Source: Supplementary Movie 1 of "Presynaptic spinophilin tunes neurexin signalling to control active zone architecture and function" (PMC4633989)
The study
The authors work on the glutamatergic neuromuscular junction (NMJ) of Drosophila larvae, where motor neuron terminals contact muscle. They ask what the scaffold protein spinophilin does in presynaptic active zones, the sites of vesicle release, by comparing control larvae with spinophilin mutants.

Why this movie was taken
It is the control example for imaging release at single active zones. The calcium sensor myrGCaMP5 is expressed on the postsynaptic (muscle) side and brightens when calcium rises there in response to transmitter release. No stimulation is given. The caption states 98 s of recording; the text says imaging lasted 100 s. There is one panel, in false colour, apparently dark purple for low and yellow to white for high signal. The yellow outline is not explained; it probably marks the NMJ area analysed. The file has 1901 frames, many of them repeats. No clock or scale bar is visible.

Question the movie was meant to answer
Where and how often do spontaneous release events occur along a control NMJ, as a baseline for comparison with the mutant?

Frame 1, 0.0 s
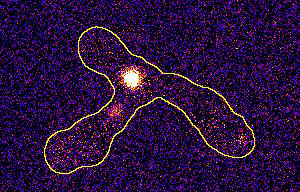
The motor neuron ends here as a branched chain of boutons pressed into the muscle, each normally holding many active zones, where scaffold proteins keep glutamate vesicles close to calcium channels. Even without action potentials, a vesicle occasionally fuses; its glutamate opens the ionotropic receptors clustered directly opposite, and these let in calcium along with sodium. myrGCaMP5, tethered to the muscle membrane by its lipid anchor, catches that calcium, so the muscle reports where the neuron released. With no stimulation given, the recording probes how often, and at which sites, control terminals release spontaneously, the baseline for judging loss of spinophilin.

The terminal is already active: postsynaptic calcium is strongly raised at one compact site near the branch point, while most of the outlined junction stays close to background. Such confinement fits glutamate from one vesicle acting on one receptor field, though calcium spread and optical blur make the spot larger than the synapse itself, and near-simultaneous release from neighbouring active zones is possible. A second, much weaker signal lies in the adjoining branch; it could be an earlier event decaying, a smaller or out-of-focus response, or one just beginning. A single frame cannot separate these, nor show when the bright event started.

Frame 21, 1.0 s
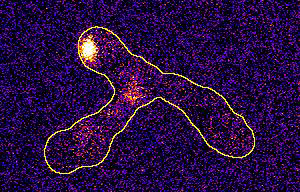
Separate active zones along the terminal are releasing one after another, each raising calcium only in the muscle membrane facing it. The site near the branch point fades in place over several hundred milliseconds while at least six others light up: two by 0.2 s, one in the far branch at 0.7 s, two more by 0.9 s, and now a strong one at the edge of the terminal bouton. That bouton had already responded at a different spot, so neighbouring release sites within one bouton appear to act separately. The scattered order, with no moving front, argues against a spreading calcium wave or one action potential driving all the sites together.

Responses appear within about 0.2 s but fade more slowly. Glutamate currents typically last milliseconds, so the tail probably reflects calcium clearance and its unbinding from myrGCaMP5. The weak signal noted at 0.0 s brightened by 0.2 s, which makes simple decay unlikely: it was either a response beginning or an older one followed by new release nearby.

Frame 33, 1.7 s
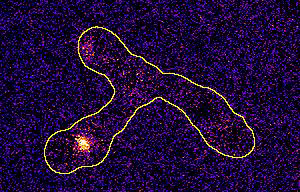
The terminal quiets briefly, then releases again in a different branch. The muscle facing the bouton that responded at 1.0 s loses much of its calcium signal within about 0.1 s, then keeps a weak tail to 1.7 s, while the site near the branch point fades almost to background. Neither rebrightens, so no further release is evident there. The quick drop followed by a slower tail would fit calcium first diffusing away and being buffered, then being pumped out as myrGCaMP5 releases it.

At 1.5 s a new compact response appears in the end bouton of the adjoining branch, which showed only diffuse residual signal at 1.4 s, and it is still raised at 1.7 s. The membrane between the two boutons stays dim, supporting a separate, probably single-vesicle fusion. Whether an earlier release site was reused or a neighbour released is unclear. One clear new event in 0.7 s, after several in the previous second, fits random spontaneous fusion; the interval is too short to show a change in rate.

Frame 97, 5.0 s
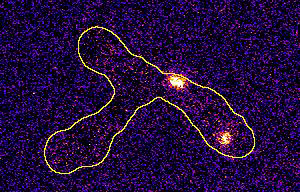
Spontaneous release continues at a few scattered sites, and two of them fire again within a second. In the end bouton active at 1.7 s, muscle calcium falls to a diffuse residue by 2.3 s, then a smaller compact response returns close by at 2.5 s and is already fading at 2.7 s. Decay alone would not refocus the signal, so another vesicle probably fused at that active zone or a close neighbour.

The muscle then stays near baseline, apart from a weak, diffuse signal in the far branch from about 3.1 s, until strong calcium entry at 4.3 s where that branch leaves the branch point. This response drops by more than a third by 4.5 s, then regains full strength by 4.7 s, slightly shifted. A slowly clearing calcium load could not rise again, so a second vesicle probably fused there, at the same or an adjacent zone. The site is still about as bright at 5.0 s, when the far end bouton also responds, while membrane between the two sites stays much dimmer, favouring independent fusions over spreading calcium.

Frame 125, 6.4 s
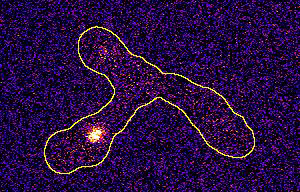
Two active zones in the far end bouton release within about 0.2 s of each other, then the whole junction falls quiet before release resumes in the other two branches. At 5.2 s the muscle shows a second calcium response nearer the bouton tip, while the first persists as a weaker patch. Calcium spreading from the first site should form a dimmer, broader signal, so a separate fusion at a neighbouring zone is more likely. Their closeness in time could be chance; one pair cannot show coupling.

The muscle facing the base of the far branch loses over half of its remaining calcium signal by 5.4 s and nearly all by 5.6 s. It fades in place, without the rebrightening seen at 4.7 s, so no further release is evident there.

After near-baseline calcium at 5.9 s, one end bouton responds weakly at 6.1 s and fades, then a strong response appears in the other branch by 6.4 s. Their different strengths may reflect glutamate load, receptor number, focus or a missed peak.

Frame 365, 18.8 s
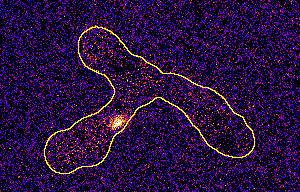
Spontaneous release continues at nearly two clear events per second and moves among all three branches. About twenty separate responses appear between 6.4 and 18.8 s, rarely more than a second apart, and the far branch takes the largest share. Muscle calcium rises strongly at that branch's mid-length at 7.0 s and in its end bouton at 9.3 and 13.6 s. The first short branch, whose end bouton responded at 1.0 s, releases in that bouton at 8.0 and 17.5 s and at its neck at 14.9 and 16.7 s. The second short branch, active at 1.7 and 6.4 s, responds near the branch point at 14.0 s and along its neck at 18.8 s.

Neighbouring active zones often release separately. At 13.8 s a second focus appears in the far end bouton, closer to the branch point, while the 13.6 s one is still bright and dimmer membrane divides them. The neck site of 14.9 s fades by 15.3 s and then brightens again almost in place at 15.5 s, so the same zone or a close neighbour probably released twice.

The 14.9 s response coincides with one in the far end bouton, but the rest of the junction stays dim. At this rate of release such overlaps are expected by chance, without a shared action potential.

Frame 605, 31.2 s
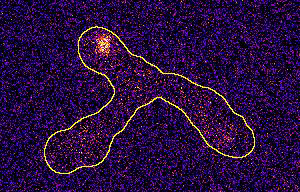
All three branches keep releasing at about the same pace, some twenty clear responses in 12 s, and two spots appear to be used twice. Near the tip of the second short branch's end bouton, muscle calcium rises strongly at 20.8 s, is back near baseline by 22.3 s, and rises again at almost the same place at 25.0 s. The first short branch's bouton does the same at its tip edge, at 23.7 and 29.9 s. The gaps rule out lingering tails, so the same active zones or close neighbours probably released again. Other work at this NMJ finds that most zones fuse less than one vesicle a minute, while a small group releases several times (PMC9846329).

Other sites differ each time. The far branch responds strongly at mid-length at 21.7 s and nearer its end bouton at 23.1 s, then more weakly at 26.6, 30.1 and 30.9 s. The second short branch's neck responds at 24.8 s, at a place distinct from its 18.8 s site, 0.2 s before the tip of its bouton. Dim membrane between them favours separate fusions.

The terminal is truly quiet at 27.0–28.1 s and again at 28.7–29.5 s. Pauses of about a second are expected from random fusion at this rate, so no loss of release competence need be invoked. At 31.2 s the first short branch's bouton responds again.

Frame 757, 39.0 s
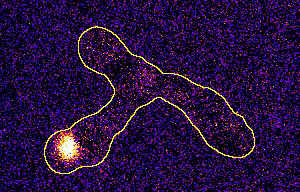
The terminal releases faster, with nearly four clear responses per second over this interval, about twice the pace of the preceding 12 s. All three branches take part, the far branch most. Its end bouton responds at 32.6 and 35.5 s, its base at 34.2 s and its mid-length at 34.5 s. The second short branch's bouton responds at two adjacent spots at 32.8 and 33.0 s, both visible together with a slight dip between them, so two neighbouring active zones probably released.

In the first short branch, strong responses appear at the neck at 34.9 s, at its lower edge at 36.1 s, nearer the branch point at 37.3 s and on the bouton side at 37.5 s. The second short branch follows with a very strong neck response at 37.8 s, and at 38.4 s the branch point and the base of the far branch respond together. This back-and-forth order, with dim membrane between sites, argues against a spreading calcium wave, and the staggered starts argue against one action potential.

The broad response near the second short branch's tip at 39.0 s may reflect more glutamate, several vesicles or a view near its peak. So dense a run hints that release probability rose for some seconds across the terminal, perhaps through presynaptic calcium, but this sensor reports only the muscle side and random fusion also clusters.

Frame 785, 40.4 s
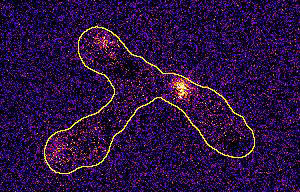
Release continues site by site, and within about half a second active zones in all three branches have probably fused vesicles. The muscle first clears the 39.0 s calcium load: the signal drops sharply by 39.2 s, then fades in place to a diffuse residue by 39.8 s. This decay supports the idea that 39.0 s was near the peak.

At 39.8 s the first short branch's end bouton responds strongly, and it has lost about half of that rise by 40.2 s, when a small, sharp response appears at the base of the far branch. By 40.4 s this one is brighter in exactly the same place, so it was probably caught early, as calcium entered and myrGCaMP5 bound it; a second fusion at that zone is also possible.

The second short branch's bouton brightens weakly at 40.2 s, closer to its edge than at 39.0 s. A fading tail should not do this, so a smaller or out-of-focus release nearby is likely. The branch point stays dim throughout, favouring independent fusions over a travelling signal.

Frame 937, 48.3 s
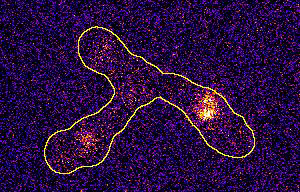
Release keeps moving among the three branches, with about twenty clear responses in 8 s, and the two short-branch end boutons are used repeatedly. The first short branch responds at its neck at 40.8 s, on the bouton side at 42.1 s and strongly in the bouton at 45.8 s. There the focus widens and shifts toward the outer edge by 46.0 s, probably as a neighbouring zone adds a second fusion. The same bouton responds at two further spots at 47.0 and 47.7 s.

In the second short branch's bouton, muscle calcium rises at the outer edge by 42.1 s, strongly near the centre at 42.9 s, and again at 44.4 s, slightly nearer the neck. The 42.9 s response had faded to a weak tail before then, so this is probably a separate fusion. After near-baseline calcium at 45.0–45.6 s, this bouton responds once more, moderately, at 47.9–48.1 s.

The far branch contributes weak responses in its end bouton at 41.7–41.9 s, then a strong one at mid-length at 47.9 s. By 48.3 s a second, brighter focus lies just beyond it, separated by a slight dip, so the elongated shape probably comes from two neighbouring zones fusing about 0.4 s apart. Four responses start in three branches within 0.4 s near 47.7–47.9 s, at different strengths, with most of the junction still dim; chance overlap explains this better than a shared action potential.

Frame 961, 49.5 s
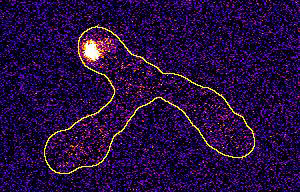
Neighbouring active zones release in close succession, first in the far branch and then in one short branch's end bouton. As muscle calcium at the far branch's mid-length falls, a small, sharp response appears at 48.5 s nearer the tip. It is brighter than the fading patch and separated from it by dimmer membrane, so a second fusion explains it better than spreading calcium. Both responses decay in place to a diffuse residue by 48.9 s, and the weak response in the other short branch has also gone.

The bouton that responded at 47.0 s then responds along one edge at 49.1 s and fades by 49.3 s. At 49.5 s, a much stronger response appears on its opposite side, while the first site remains as a weak patch, so a different active zone probably released. Its greater strength could reflect more glutamate, several vesicles, more receptors or a view nearer the peak; display saturation hides its true height. Two such pairs do not show that one release triggers the next.

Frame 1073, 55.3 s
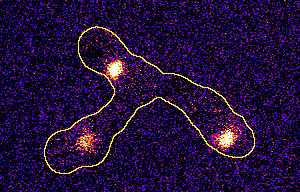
Release continues with strong responses in all three branches and ends with three zones starting almost together at 55.3 s. The 49.5 s site fades to half by 49.9 s and then regains nearly full strength at 50.1 s, so the same active zone or a close neighbour probably released again. Meanwhile the far branch responds strongly at mid-length at 49.7 s and at its base at 50.3 s, and the second short branch's neck at 49.9 s.

The pace then eases. The far end bouton responds weakly at 51.4–51.6 s, the base of that branch, closer to the branch point, at 52.0 s, and the first short branch's bouton at 52.4 s and strongly at 53.8 s. After a quiet second, strong responses start at that branch's neck and in the far end bouton, with a moderate one in the second short branch's bouton, all between 55.1 and 55.3 s. An action potential would probably engage many zones together; here most of the junction stays dim and the strengths differ, so chance overlap of independent fusions fits better.

Recently active patches now dip below their surroundings, which suggests subtraction of a recent baseline, so the fading times may understate how long calcium stays raised.

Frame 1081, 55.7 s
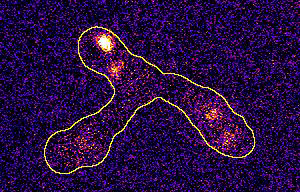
Two further active zones release within about 0.1 s, one in a short branch's end bouton and one in the far end bouton, so five sites have now responded in under half a second. At 55.4 s muscle calcium is newly raised near the short-branch bouton's tip, beyond its neck site, and in the far bouton closer to the branch point than its 55.3 s site. The new sites lie in opposite directions relative to the older ones, with dimmer membrane between each pair, which again argues against spreading calcium. Their later start also makes one synchronous volley unlikely, although a cluster this tight leaves room for some shared rise in release probability.

All three older responses fade in place by 55.7 s, and so does the new far-bouton response. The new tip response instead strengthens without shifting, so it was either caught while calcium was still binding myrGCaMP5 or renewed by a second vesicle at that zone.

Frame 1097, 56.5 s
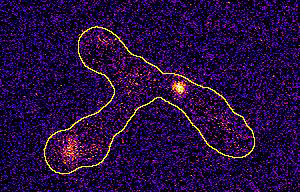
The cluster of releases ends, the muscle clears its calcium for about 0.6 s with no clear new event, and then active zones in two branches release almost together. The strong response near the short-branch bouton's tip loses most of its signal between 55.7 and 55.9 s, then fades slowly in place to a faint patch by 56.5 s. The other sites fade too, so any shared rise in release probability was brief, and chance clustering remains the simpler reading.

Between 56.3 and 56.5 s, muscle calcium rises in a small, sharp spot at the base of the far branch, a region also active at 40.2 and 50.5 s, and more weakly and broadly in the other short branch's end bouton. This second response lies nearer the tip than that bouton's 55.7 s residue, so a different active zone probably released. Its broader shape may mean it is out of focus or was caught later, after calcium had spread. Dim membrane between the two sites favours independent fusions.

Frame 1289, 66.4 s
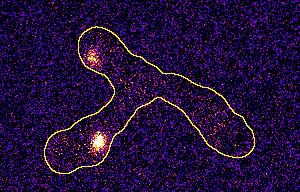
Spontaneous release stays brisk, at more than two clear responses per second, spread across all three branches. As the 56.5 s responses fade, a very strong one appears at the second short branch's neck at 56.7 s, followed by the first short branch's bouton at 56.9 s. The first pause longer than a second comes only at about 61–62.2 s.

The far branch is active along its length: near the end bouton at 58.4, 60.2 and 60.6 s, toward the branch point at 62.5 s, at its base at 63.3 s, at its tip at 59.6 s and more strongly at 64.2 s, and at mid-length at 65.4 s. The 60.6 s focus arises beside the fading 60.2 s one, which suggests a neighbouring active zone. In the second short branch's bouton, responses on the neck side at 58.6, 64.0 and 66.4 s lie close together, so the same zone or near neighbours probably released repeatedly; the 63.1 s response lies almost on the 56.5 s site, nearer the tip.

The first short branch responds near its bouton tip at 59.8 s, along its side at 60.6 s, at the neck at 63.1 s and on the bouton's neck side at 66.2 s. Near-baseline calcium between these argues against one moving signal. At 66.4 s both short branches are bright, but the first began 0.2 s earlier and membrane between them is dim; chance overlap remains sufficient.

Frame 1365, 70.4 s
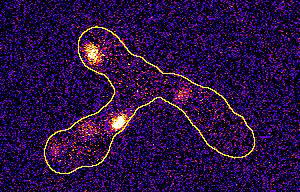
Release continues around the 66.4 s sites, pauses once, then resumes on both short branches at or near recently used active zones. As the muscle clears the 66.4 s calcium loads, a strong response appears near the branch point at 66.6 s and fades in place by 67.3 s. Small responses follow in the first short branch, on the bouton's neck side at 67.3 s and at the neck at 67.5 s, then a strong one near its tip at 68.1 s. From about 68.7 to 69.5 s no new response appears. At 69.1 s the strong 66.4 s site dips below its surroundings, supporting baseline subtraction rather than a fall below resting calcium.

At 69.7 s both short-branch boutons respond within the same 0.2 s. The first short branch uses nearly the same spot as at 66.2 s. In the second, the focus moves by 69.9 s to the opposite side of the bouton, so two neighbouring zones probably released. The base of the far branch also responds at 69.9 s, and by 70.3 s a fresh fusion lights the first bouton nearer its tip while a very strong response appears along the second short branch's connecting stretch. Dim membrane between these sites, their staggered starts and unequal strengths still favour overlapping independent fusions.

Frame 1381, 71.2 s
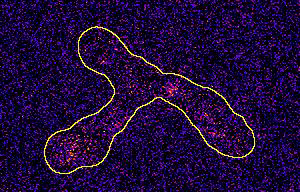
Three further active zones release within about 0.4 s, extending the 70.4 s cluster before the muscle clears most of its calcium. By 70.5 s two compact responses have appeared in the far branch, one at mid-length and a sharper one nearer the tip. Dimmer membrane separates them and both fade in place, so two fusions fit better than one spreading load. By 70.8 s the short-branch bouton next to the strong connecting-branch site responds near its centre, where signal was low at 70.5 s.

The connecting-branch response drops sharply within 0.1 s, then lingers as a weak patch to 71.2 s without moving toward that bouton, which argues against calcium travelling there. The staggered starts also argue against one synchronous volley. As at 55 s, a brief shared rise in release probability remains possible, but chance clustering could suffice.

At 71.2 s a weak focus stands out at the base of the far branch, closer to the branch point than the 70.4 s site, probably a small or out-of-focus release at a neighbouring zone.

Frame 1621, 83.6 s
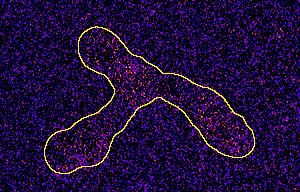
Spontaneous release resumes within a second of the 71.2 s cluster, then slows. Nine clear responses start between 72.0 and 74.5 s. The far branch responds in its end bouton at 72.0 s and very strongly at its base at 73.6 s, then at its tip by 73.9 s, while the first short branch responds at its neck at 72.2 s and in its bouton at 72.6 s, and the second at its bouton's outer edge at 73.9 s. Beside the far tip, muscle calcium appears at 74.1 s and keeps strengthening in place to 74.5 s. A single fusion rises within about 0.2 s elsewhere, so further vesicles probably fused at that active zone or close neighbours.

From 75 s the pace falls to about one clear response per second, and the longest pause reaches 2.3 s, but strong events still occur. At 78.2 s the outer edges of both short-branch boutons are strongly raised, joined at 78.4 s by a weaker site in the second. At 80.7 s the first bouton and the far branch's base respond together, the branch point responds at 82.3 s, and the first branch's neck at 83.1 s. Dim membrane between these sites again favours independent fusions.

By 83.6 s only a diffuse residue remains. Slower release after a busy spell could be chance or a small fall in release probability; the strength of the later responses gives no sign that vesicles ran out.

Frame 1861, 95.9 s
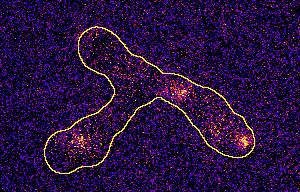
The terminal keeps releasing in all three branches, at about 1.7 clear responses per second, never silent for much more than a second. The first short branch is prominent: the outer edge of its end bouton responds at 86.4 s and very strongly at 88.1 s, close to the 78.2 s site, its neck at 89.3 s, and two spots nearer the tip at 91.0 and 91.2 s. Repeated use of that outer edge suggests one active zone or a group of close neighbours with a higher chance of release. The second short branch's bouton responds at 84.0 s, at its edge at 85.8 s and mid-bouton at 94.9 s.

The far branch releases at its base at 85.0 and 89.5 s and in its end bouton at 87.1 s. At 92.2 s three sites start together: near the branch point, strongly, and in both short-branch boutons, more weakly. The far branch stays dim, so this does not look like an action potential invading the whole terminal.

At 95.5 s the far branch's base responds strongly, near its 89.5 s site, together with a weaker site toward the end bouton. Both have begun to fade by 95.9 s, when the tip of that branch and the second short branch's bouton respond. Their broad or sharp appearance at 95.9 s thus follows their age: the oldest are the most diffuse.

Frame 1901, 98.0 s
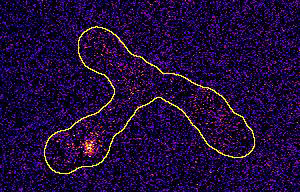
The recording ends with both short branches releasing while the far branch falls quiet, its base and tip responses from 95.9 s mostly cleared by 96.3 s. In the second short branch's bouton, the 95.9 s response doubles in brightness in place by 96.1 s and is still strong at 96.5 s, a slower fall than most. It was probably caught as it began and may have been prolonged by another vesicle at the same active zone or a close neighbour.

The first short branch's bouton responds very strongly at its outer edge at 96.1 s, the spot it has used repeatedly. That calcium fades in place, and at 96.8 s an equally strong, compact response appears nearer the neck, so a second zone probably released rather than calcium spreading. By 97.6 s the junction is near baseline; then the second bouton responds at 98.0 s, displaced from its earlier site, probably through a neighbouring zone.

Over the whole recording, control release stays local, asynchronous and uneven, at about two clear responses per second, with some spots used many times. Any effect of losing spinophilin needs the mutant comparison.

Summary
The motor neuron's active zones fuse glutamate vesicles without stimulation. Glutamate opens receptors on the facing muscle, calcium enters, and membrane-bound myrGCaMP5 reports that local rise. Over 98 s, control release stayed confined to small, scattered sites in all three branches and never stopped for long: about 210 clear responses, or roughly 2.2 per second, with no pause beyond about 2.3 s. Responses appeared within about 0.2 s and faded in place, keeping about half of their rise after 0.2 s, 30% after 0.4 s and 10% after 0.8 s, as calcium cleared and left the sensor; apparent baseline subtraction may shorten the tail. Neighbouring sites in one bouton often responded separately (13.6–13.8, 32.8–33.0, 47.9–48.3 s), with dimmer membrane between them, which favours independent fusions over a spreading wave. Some sites faded and rebrightened (4.3–4.7, 49.5–50.1 s), as repeated release would do. The pace was about 2.0 clear responses per second to 35 s, 2.7 from 35 to 75 s, and 1.5 afterwards.

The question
The movie answers where at bouton scale, and how often for the whole junction, but only partly for single active zones. Release occurs in both short-branch boutons, their necks, the branch point and all along the far branch. Per unit area it is densest in the first short branch (bouton and neck) and about four times sparser in the connecting stretch of the second. The count depends on the cut-off: about 160 strong responses, about 330 if faint ones are included. The number of responses starting in each 0.2 s step matches random, independent fusion closely, and never exceeds four even with faint ones included. By contrast, in a companion file showing a junction with this same outline, synchronous volleys recur 35 times at regular intervals, matching the authors' stimulation protocol although the file is captioned as unstimulated mutant. Each volley lights 8 to 16 sites across all three branches. Without an active-zone marker, blur prevents assigning responses to individual zones, and one control junction cannot show what spinophilin does.

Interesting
First, a few spots were used far more than others: one in the far end bouton and two in the first short branch's bouton each gave 13 or 14 clear responses. In a related study single Bruchpilot-marked zones gave at most four spontaneous events in a 100 s recording (PMC10030884), so these spots probably pool several zones, or include unusually active ones, a minority known at this NMJ (PMC9846329). Repeated use is clear, the cause is not. Aligning event maps with Bruchpilot staining could separate these.

Second, the pace rose and then fell in all three branches together. On short time scales the clusters near 55 and 70 s are no tighter than chance allows, and neighbouring sites did not follow each other more often than shuffled times predict. The slower change is larger than a constant rate readily explains, but its boundaries were chosen after looking, so confidence is low. Responses stayed about as strong, which argues against simple bleaching or focus loss. Slow changes in presynaptic calcium are one possible cause; imaging it alongside longer recordings would test this.

Third, response strength varied widely, even between sites active together (55.3, 92.2 s). This could reflect glutamate load, receptor number, several vesicles, or focus and timing. The variation is clear, its biological origin uncertain. Unsaturated, faster volumetric imaging with receptor staining, plus simultaneous recording of miniature currents, would help.

